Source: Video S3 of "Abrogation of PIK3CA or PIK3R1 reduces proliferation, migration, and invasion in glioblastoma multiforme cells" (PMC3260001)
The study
The authors use lentiviral shRNA to lower PIK3CA (PI3K catalytic subunit p110α), PIK3R1 (regulatory subunit p85α) or both in human cancer cell lines, and test growth, migration and invasion.

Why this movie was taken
It belongs to a set comparing SKMG26 glioblastoma cells (which carry a PIK3CA H1047Y mutation) plated on fibronectin: parental, empty-vector control, PIK3CA shRNA, two PIK3R1 shRNAs, and both genes targeted. If it is Video S3, these cells carry PIK3CA shRNA; the treatment cannot be confirmed from the frames. Single panel, greyscale transmitted light, no fluorescent reporter. Coloured dots and lines are manual ImageJ tracks: a dot marks a tracked cell's position, a line its path; colours appear only to tell tracks apart. Imaging began 48 h after plating, every 5 min for 24 h; the file has 144 frames, so its exact time span or frame spacing is unsure. No clock or scale bar.

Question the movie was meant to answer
How do individual cells in this condition move on fibronectin, how far and how fast?

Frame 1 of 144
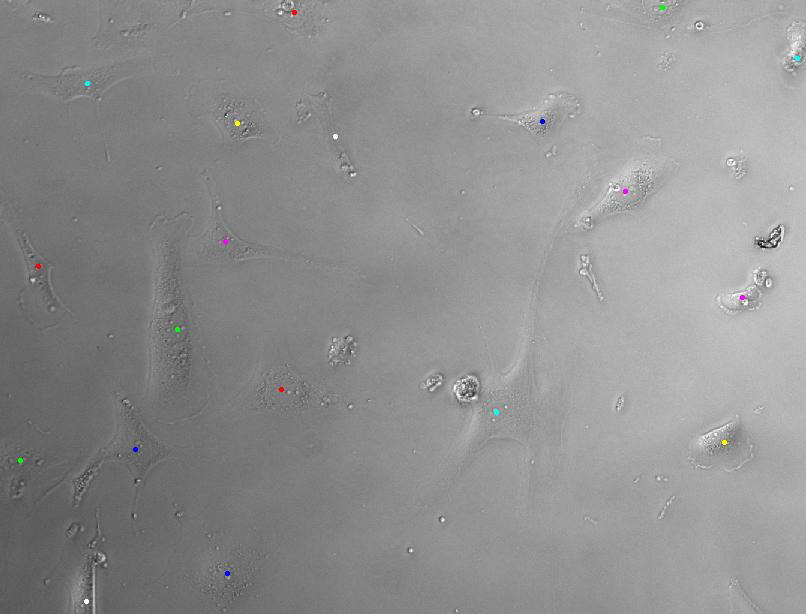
These glioblastoma cells have settled on fibronectin as a sparse population of mostly separate individuals, so each can crawl largely unhindered by neighbours. In migrating cells generally, integrins grip fibronectin and signal through FAK and Src, Rac and Arp2/3 drive actin polymerisation that pushes the front forward, and myosin II pulls the rear free. PI3K feeds this cycle: p85 stabilises and restrains p110α and brings it to activated receptors, where p110α makes PIP3, which promotes Rac activity at the front. The H1047Y mutation probably raises p110α output, so the experiment asks how much of the motility depends on it. If this is the PIK3CA shRNA condition, that output should be reduced, but the frame cannot show knockdown.

Two days after plating, the cells are well adhered yet differ widely in shape. One long cell near the left side holds a broad, ruffled lamella at one end, suggesting a front. Others are spindle-shaped or multipolar with thin processes, and a central cell sends one very long extension up toward a neighbour and shorter processes the other way; which of these leads and which trails cannot be told from one frame. Some flat, granular cells show no clear polarity. Compact, refractile clumps are probably dead or dying cells or debris. The tracks are still single points, so shape hints at direction but speed and persistence remain unknown.

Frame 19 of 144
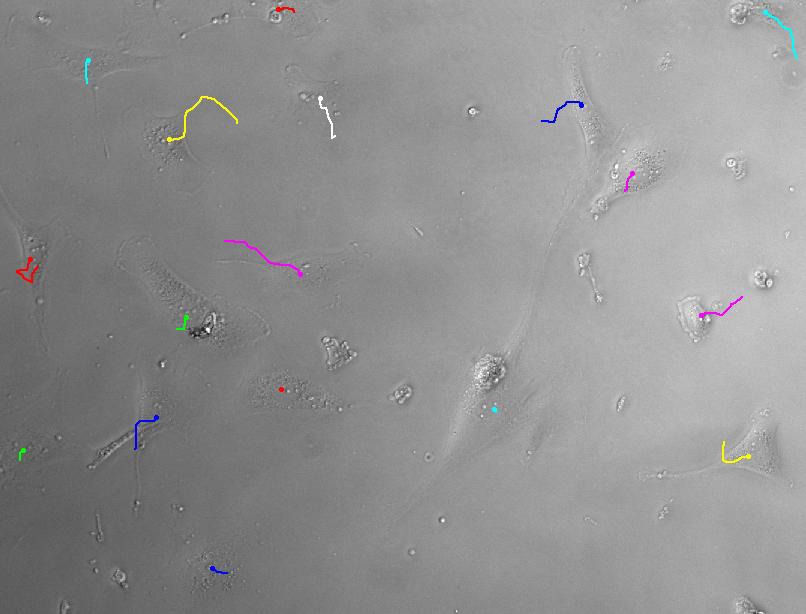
The population is motile, but each cell sets its own pace: cells that resolve one dominant front travel, while those without one stay put or circle. The multipolar cell beside the long cell waits until about frame 9, then withdraws its upper process and runs along its longest one, the farthest travel among these cells. The small fan-shaped cell at right advances behind a broad ruffled lamella, which fits sustained Rac- and Arp2/3-driven protrusion. The crescent-shaped cell below it flattens, extends lamellae at opposite ends, then one end wins and the loser thins into a tail as the cell turns. In fibroblasts, PI3K signalling helps such competing protrusions reorient the cell; here that is only a possibility. The spindle cell below the long cell creeps along its upper process. An upper cell drops its thin tail early, then elongates toward a neighbour. The upper-left cell spreads a broad lamella.

The central cell barely moves: it keeps its long upper extension and draws in one lower process while lengthening the other, so opposed adhesions probably balance the pull of myosin. The long left cell pivots without much travel, so its ruffled end is not yet acting as a front. These differences coexist with continuing motility, so any knockdown has not abolished crawling.

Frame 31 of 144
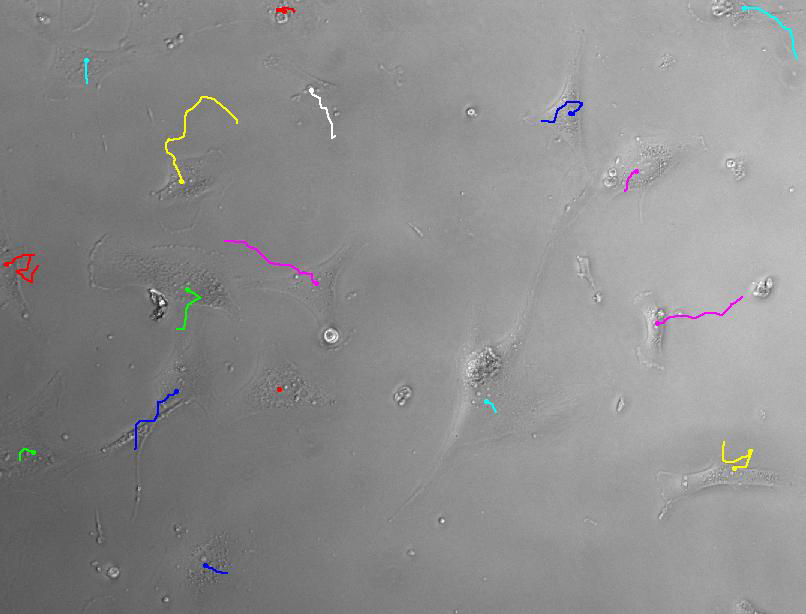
Several cells now switch fronts rather than simply speed up or slow down, so reorientation shapes their paths as much as crawling speed. The crescent-shaped cell nearly reverses: its broad lamella narrows while its thin tail thickens and spreads into a new protrusive end, leaving it stretched between both with little net travel. Probably Rac-driven actin growth rose at the old rear as contraction took over at the old front. The upper-left cell largely withdraws the broad lamella it had spread, then protrudes again and crawls toward the long cell. The multipolar cell, having run ahead, nearly pauses.

The long cell draws in its opposite end and widens its ruffled end into a lamella that wraps along one flank, so that end may be becoming the front. The fan-shaped cell travels steadily behind one front until about frame 28, when its lamella narrows. The central cell edges only slightly upward, and the flat granular cell below the long cell stays put. Protrusion is clearly intact; what varies is how long one front dominates, which cannot be assigned to PI3K without the control cells.

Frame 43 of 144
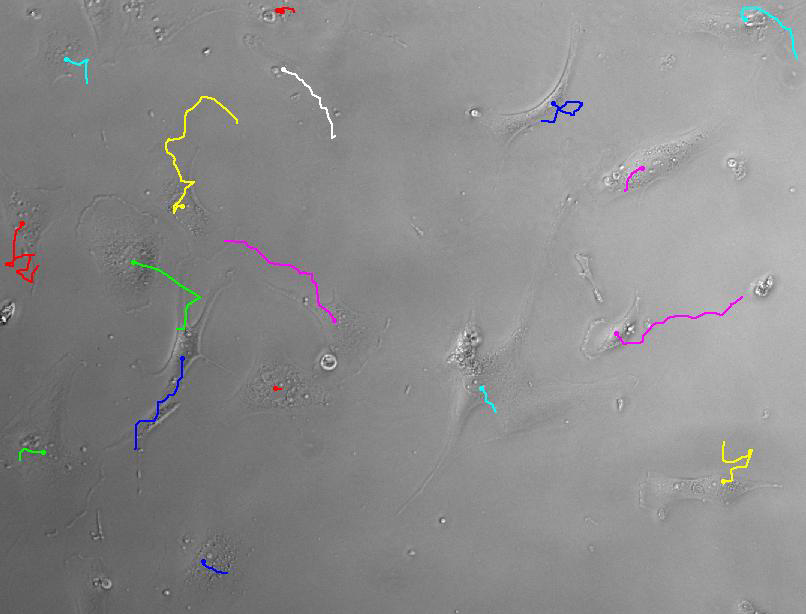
The long cell finally commits to a front: its ruffled end spreads into a broad fan, the opposite end draws in, and the granular body follows. Sustained Rac- and Arp2/3-driven actin growth probably opened that lamella while myosin contraction shortened the rear. The spindle cell advances into the vacated space, extending forked processes.

The upper-left cell narrows, crawls up against the long cell, then loses its trailing process, flattens and stalls beside it. Contact inhibition of locomotion could explain the halt, but the long cell's lamella was widening before they met, so contact need not have triggered its departure.

The fan-shaped cell's steady run was not permanent: it narrows and slows, then opens a fresh lamella on a slightly altered heading. The cell at the left edge, which had been circling, now makes a straighter run. The central and flat granular cells still barely travel. Persistence therefore changes within single cells, so differences in pace are not fixed cell types.

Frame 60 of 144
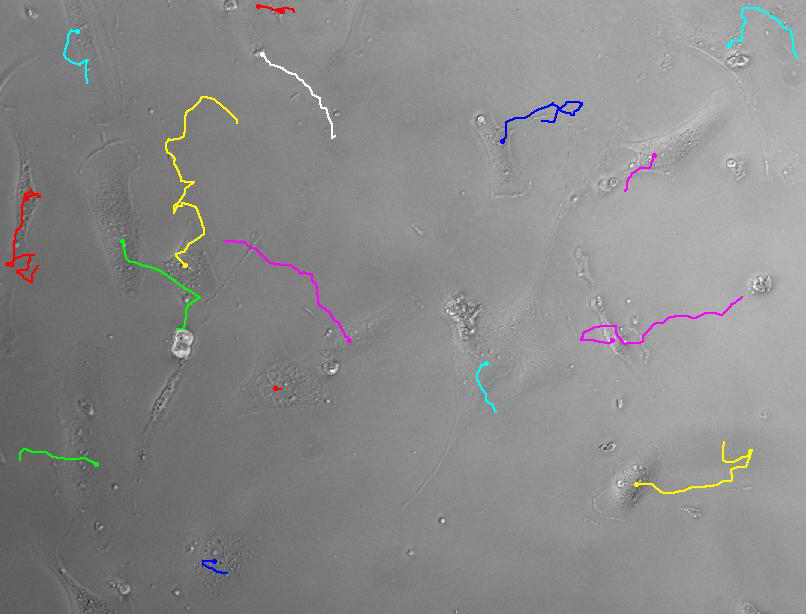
The spindle cell stops migrating to divide. It pulls in its forked processes and rounds into a smooth, refractile sphere between frames 51 and 54, leaving fine strands and a small remnant along its former upper process; by frame 60 a furrow cleaves it into two similar lobes. In dividing cells generally, CDK1 activity dismantles most focal adhesions while RhoA-driven actomyosin stiffens the cortex, then concentrates at the equator as the contractile ring. The symmetric furrow argues against simple detachment or death. The granular spindle just below stays spread, so it is probably a separate cell. One division shows that this cell could still cycle, not how fast the population grows.

Elsewhere, the crescent-shaped cell resolves its tug-of-war: one end wins, the opposite tail releases, and the compact body runs behind a new lamella. The fan-shaped cell reverses and narrows, while the stalled upper-left cell moves off past the long cell, so contact only paused it.

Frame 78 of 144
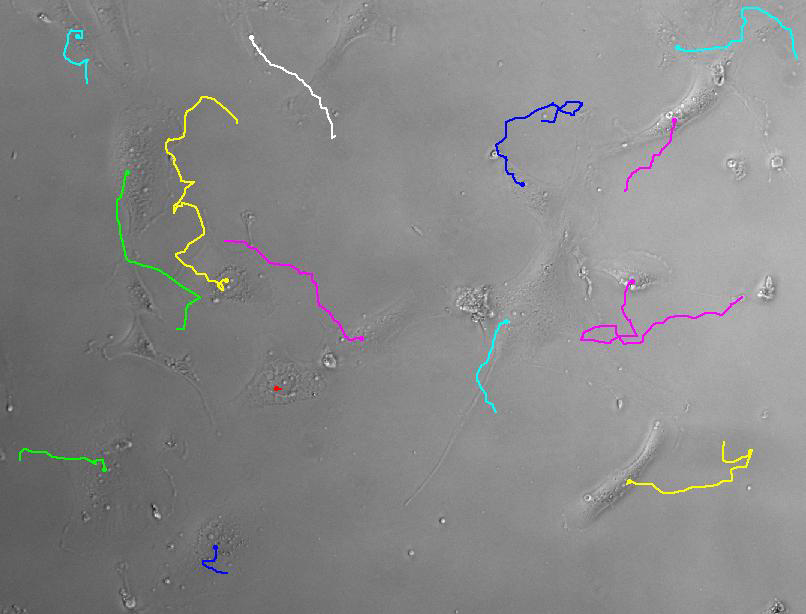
Division completes and both daughters resume crawling quickly. The two lobes flatten by frame 63, and by frame 69 the small daughters carry broad lamellae. This fits falling CDK1 activity, which in other cells lets integrin adhesions and Rac-driven protrusion rebuild after mitosis. The granular spindle below releases its lower end by frame 66 and swings up among them; it probably overlaps the lower daughter, so the long tail there cannot be assigned confidently.

The central cell now travels: its body advances along its long upper extension, which broadens into a sheet and so is its front, while the opposite, lower process is drawn out into a thin tail whose far end stays anchored. Adhesion probably outlasts contraction at that end while the front gains ground.

The crescent-shaped cell's run ends as it stretches into a long bipolar spindle with little net travel, whereas the fan-shaped cell opens a new lamella and turns onto a fresh heading. The long cell keeps its front and travels steadily; the left-edge cell leaves the field, so its path is cut short.

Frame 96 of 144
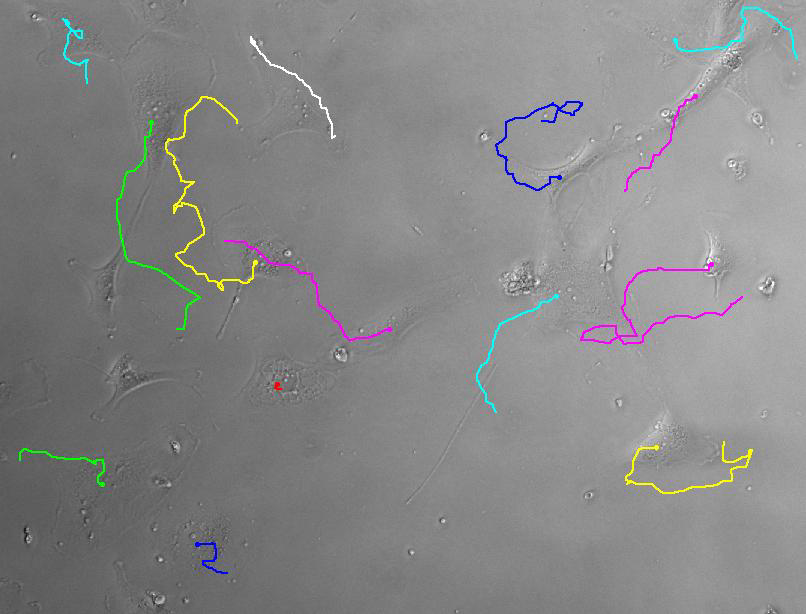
Rear release now decides which way stretched cells go. The crescent-shaped cell ends its bipolar stalemate: its leading end thins by frame 87, then lets go, and the body gathers at the former rear by frame 96, now compact and fan-like. Contraction probably overcame weakening adhesions at one end, reversing the cell without a slow turn.

The fan-shaped cell runs straight behind a broad, arched lamella through frame 87, then loses it and narrows into a slender, two-ended form. Its body keeps advancing as the lamella shrinks, so lamella width alone does not set its pace.

The cell above the central cell curves round until it meets the long beaded trailing thread of the upper-right cell, and by frame 96 it stretches out along it; the thread may guide it, but only the alignment is visible.

The central cell advances while its lower tail stays anchored at the far end and grows fainter near the body; whether it has severed is unclear. The refractile clump moves with this cell, so it is probably attached to its surface rather than loose on the fibronectin. The long cell also travels on, and a thin process bridges its rear and the upper daughter behind it; which of the two owns it is unclear.

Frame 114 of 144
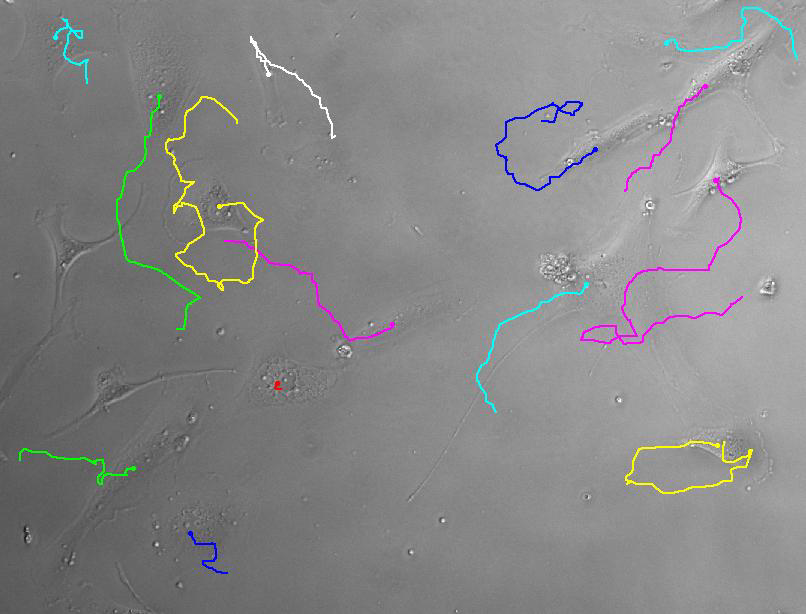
Reversal cancels much of the distance these cells crawl. The crescent-shaped cell continues in the direction set by its rear release: its peaked upper process shortens, a thin ruffled margin spreads ahead, and its track now nearly closes on its starting point. Probably the former rear has matured into an actin-driven front. Path length and net displacement would therefore report different properties, speed and persistence.

The fan-shaped cell opens an arched lamella by frame 102, loses it by 108, then turns back and stretches into several competing processes. The narrow form was a pause between fronts.

The central cell creeps forward while a faint sheet, probably its own lamella, extends toward the crescent-shaped cell. Its old extension can now be traced close to the body, so severing looks less likely. The attached clump moves along too.

At left, an untracked cell stretches a long process up to the flat granular cell, which does not visibly respond.

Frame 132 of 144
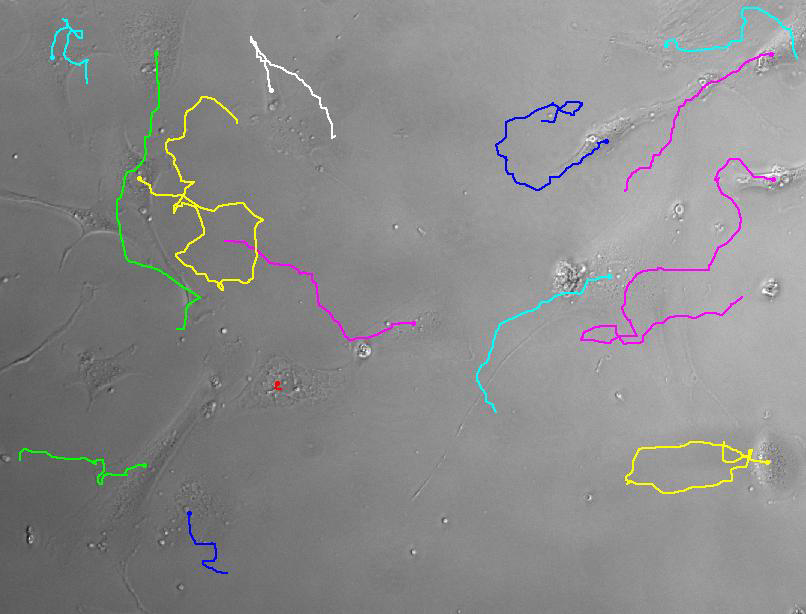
Cells that were stretched between competing ends now mostly resolve the contest by withdrawing one of them, which lets the body move. The fan-shaped cell draws in its club-ended lower process by frame 120, sends another that way, then thins it to a strand by frame 129 and loses it by 132 as the body heads for the field edge. Probably the process made adhesions too weak to resist myosin contraction. The crescent-shaped cell retracts its tapered rear, gathers into a rounded granular disc and edges beyond its nearly closed loop.

The looping cell, the former upper-left cell, crosses back over its own earlier path, narrows by frame 117, then stretches into a slender body with a long trailing process. The central cell still inches forward with its clump. Its thin tail, still continuous about frame 119, turns beaded and shows gaps by frame 132, with the far segment left in place. Probably it is breaking up under stretch, because adhesion at the tip holds.

The untracked cell withdraws the process touching the flat granular cell, which stays put, so contact produced no visible lasting effect.

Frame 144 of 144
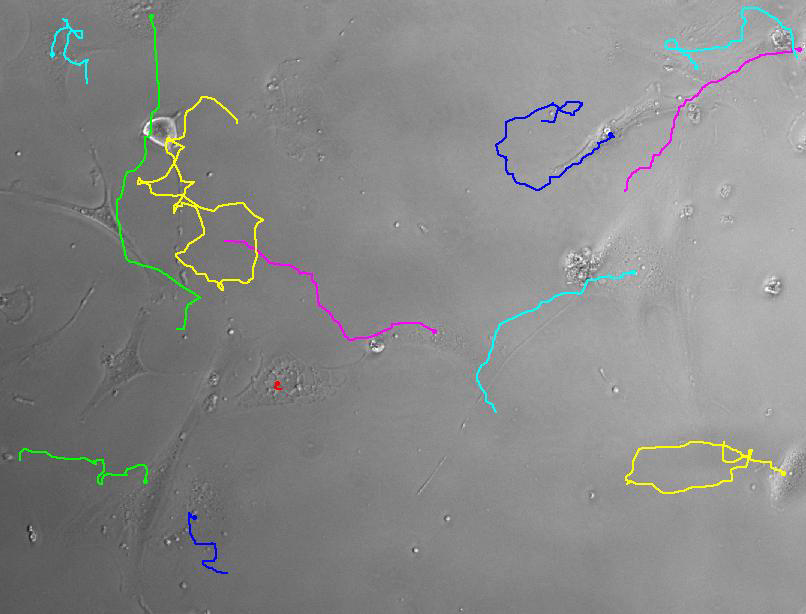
The looping cell at left abruptly gives up its spread shape, probably to enter mitosis. After moving back upward by frame 140, it is still flat at frame 143 and by frame 144 is a rounded, refractile but slightly angular body with short stubs. A beaded strand was already left along its former path before it rounded. This resembles the earlier cell's rounding before division and fits adhesion disassembly with a stiffening actomyosin cortex. No furrow is visible before the movie ends, so detachment or early death remains possible.

The central cell spreads its faint lamella further ahead and its body follows, carrying the attached clump; the far segment of its tail stays on the fibronectin, now separated by a clear gap from the part still reaching the cell. That fits a tail that broke rather than let go at its tip. The long cell keeps its front and its steady pace straight ahead. The fan-shaped cell has left the field, the crescent-shaped cell reaches its edge, and the flat granular cell stays put.

Crawling, reversal and at least one division therefore coexist in this condition. Whether PIK3CA loss slows these cells or shortens their persistence needs the control tracks.

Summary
These glioblastoma cells crawl on fibronectin as individuals, and whether they travel or wander depends on how long one front dominates. In crawling cells generally, Rac and Arp2/3 extend the front, integrins grip, and myosin II frees the rear. By frame 31 several cells were switching fronts. The long cell committed by frame 43, turned once before about frame 60 and then kept a nearly straight heading. The multipolar cell beside it ran along its longest process from about frame 9. The crescent-shaped cell stretched into a bipolar spindle (frame 78), released one end by frame 96 and returned almost to its start by frame 114. The spindle cell rounded between frames 51 and 54 and was furrowed by frame 60; its daughters had broad lamellae by frame 69. The looping cell rounded abruptly between frames 143 and 144, probably for mitosis.

The central cell crawled along its long upper extension, which became a broad sheet, while a lower process was drawn out into an anchored tail that broke into segments by frame 132.

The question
The movie answers this partly. The cells move, but very unevenly. By frame 144 the long cell was displaced about one and a half times its own starting length, roughly three quarters of the path it crawled. The multipolar and upper-right cells were displaced about 70% as far as the long cell and kept even straighter paths; the central cell covered somewhat less, mostly after frame 31. The looping cell crawled several times farther than its net displacement, and the crescent-shaped cell's loop had nearly closed by frame 114. The flat granular cell stayed put throughout.

Absolute speed cannot be given, because there is no scale bar and frame spacing is uncertain. Some cells divided or left, shortening their tracks. The field stays sparse: the share of it with cell texture hardly changes from first frame to last (about 20% to 18%), whereas it rises by about 75–105% in four of the study's five other movies. That would fit slower population growth here, but cells also enter and leave and those movies carry no labels. Whether PIK3CA loss changed speed or persistence needs identified controls; here it clearly did not abolish motility, if knockdown occurred.

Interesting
1. Three cells loop back toward ground they crossed: the crescent-shaped cell, the looping cell and the cell above the central cell. Their loops do not share one handedness, which argues against stage drift. Other cells can respond to ground they have already modified (PMC8257581), and tubular tracks left by fibroblasts can steer cancer cells (PMC10431708). The cell above the central one does line up along a neighbour's trailing thread by frame 96. Chance turning is equally plausible; the loops are clear, the cause is a guess. Compare return rates with simulated persistent random walks, and image labelled fibronectin and membrane.

2. The central cell's tail is continuous to about frame 119, beaded soon after and gapped by frame 132, with its far segment left in place to the end. It probably snapped, leaving membrane behind, though very thin links could be invisible here. A membrane dye with paxillin imaging, with and without myosin inhibition, would test tail breakage and adhesion release.

3. A compact refractile clump lies against the central cell at frame 1, shifts over its body by about frame 17, loosens into a granular cluster between frames 28 and 43, and then travels with the cell to the end. It is probably a dying cell or debris stuck to the surface, perhaps being engulfed. Co-movement is clear; engulfment is speculative. Confocal imaging with membrane, death and pH-sensitive dyes would distinguish these.

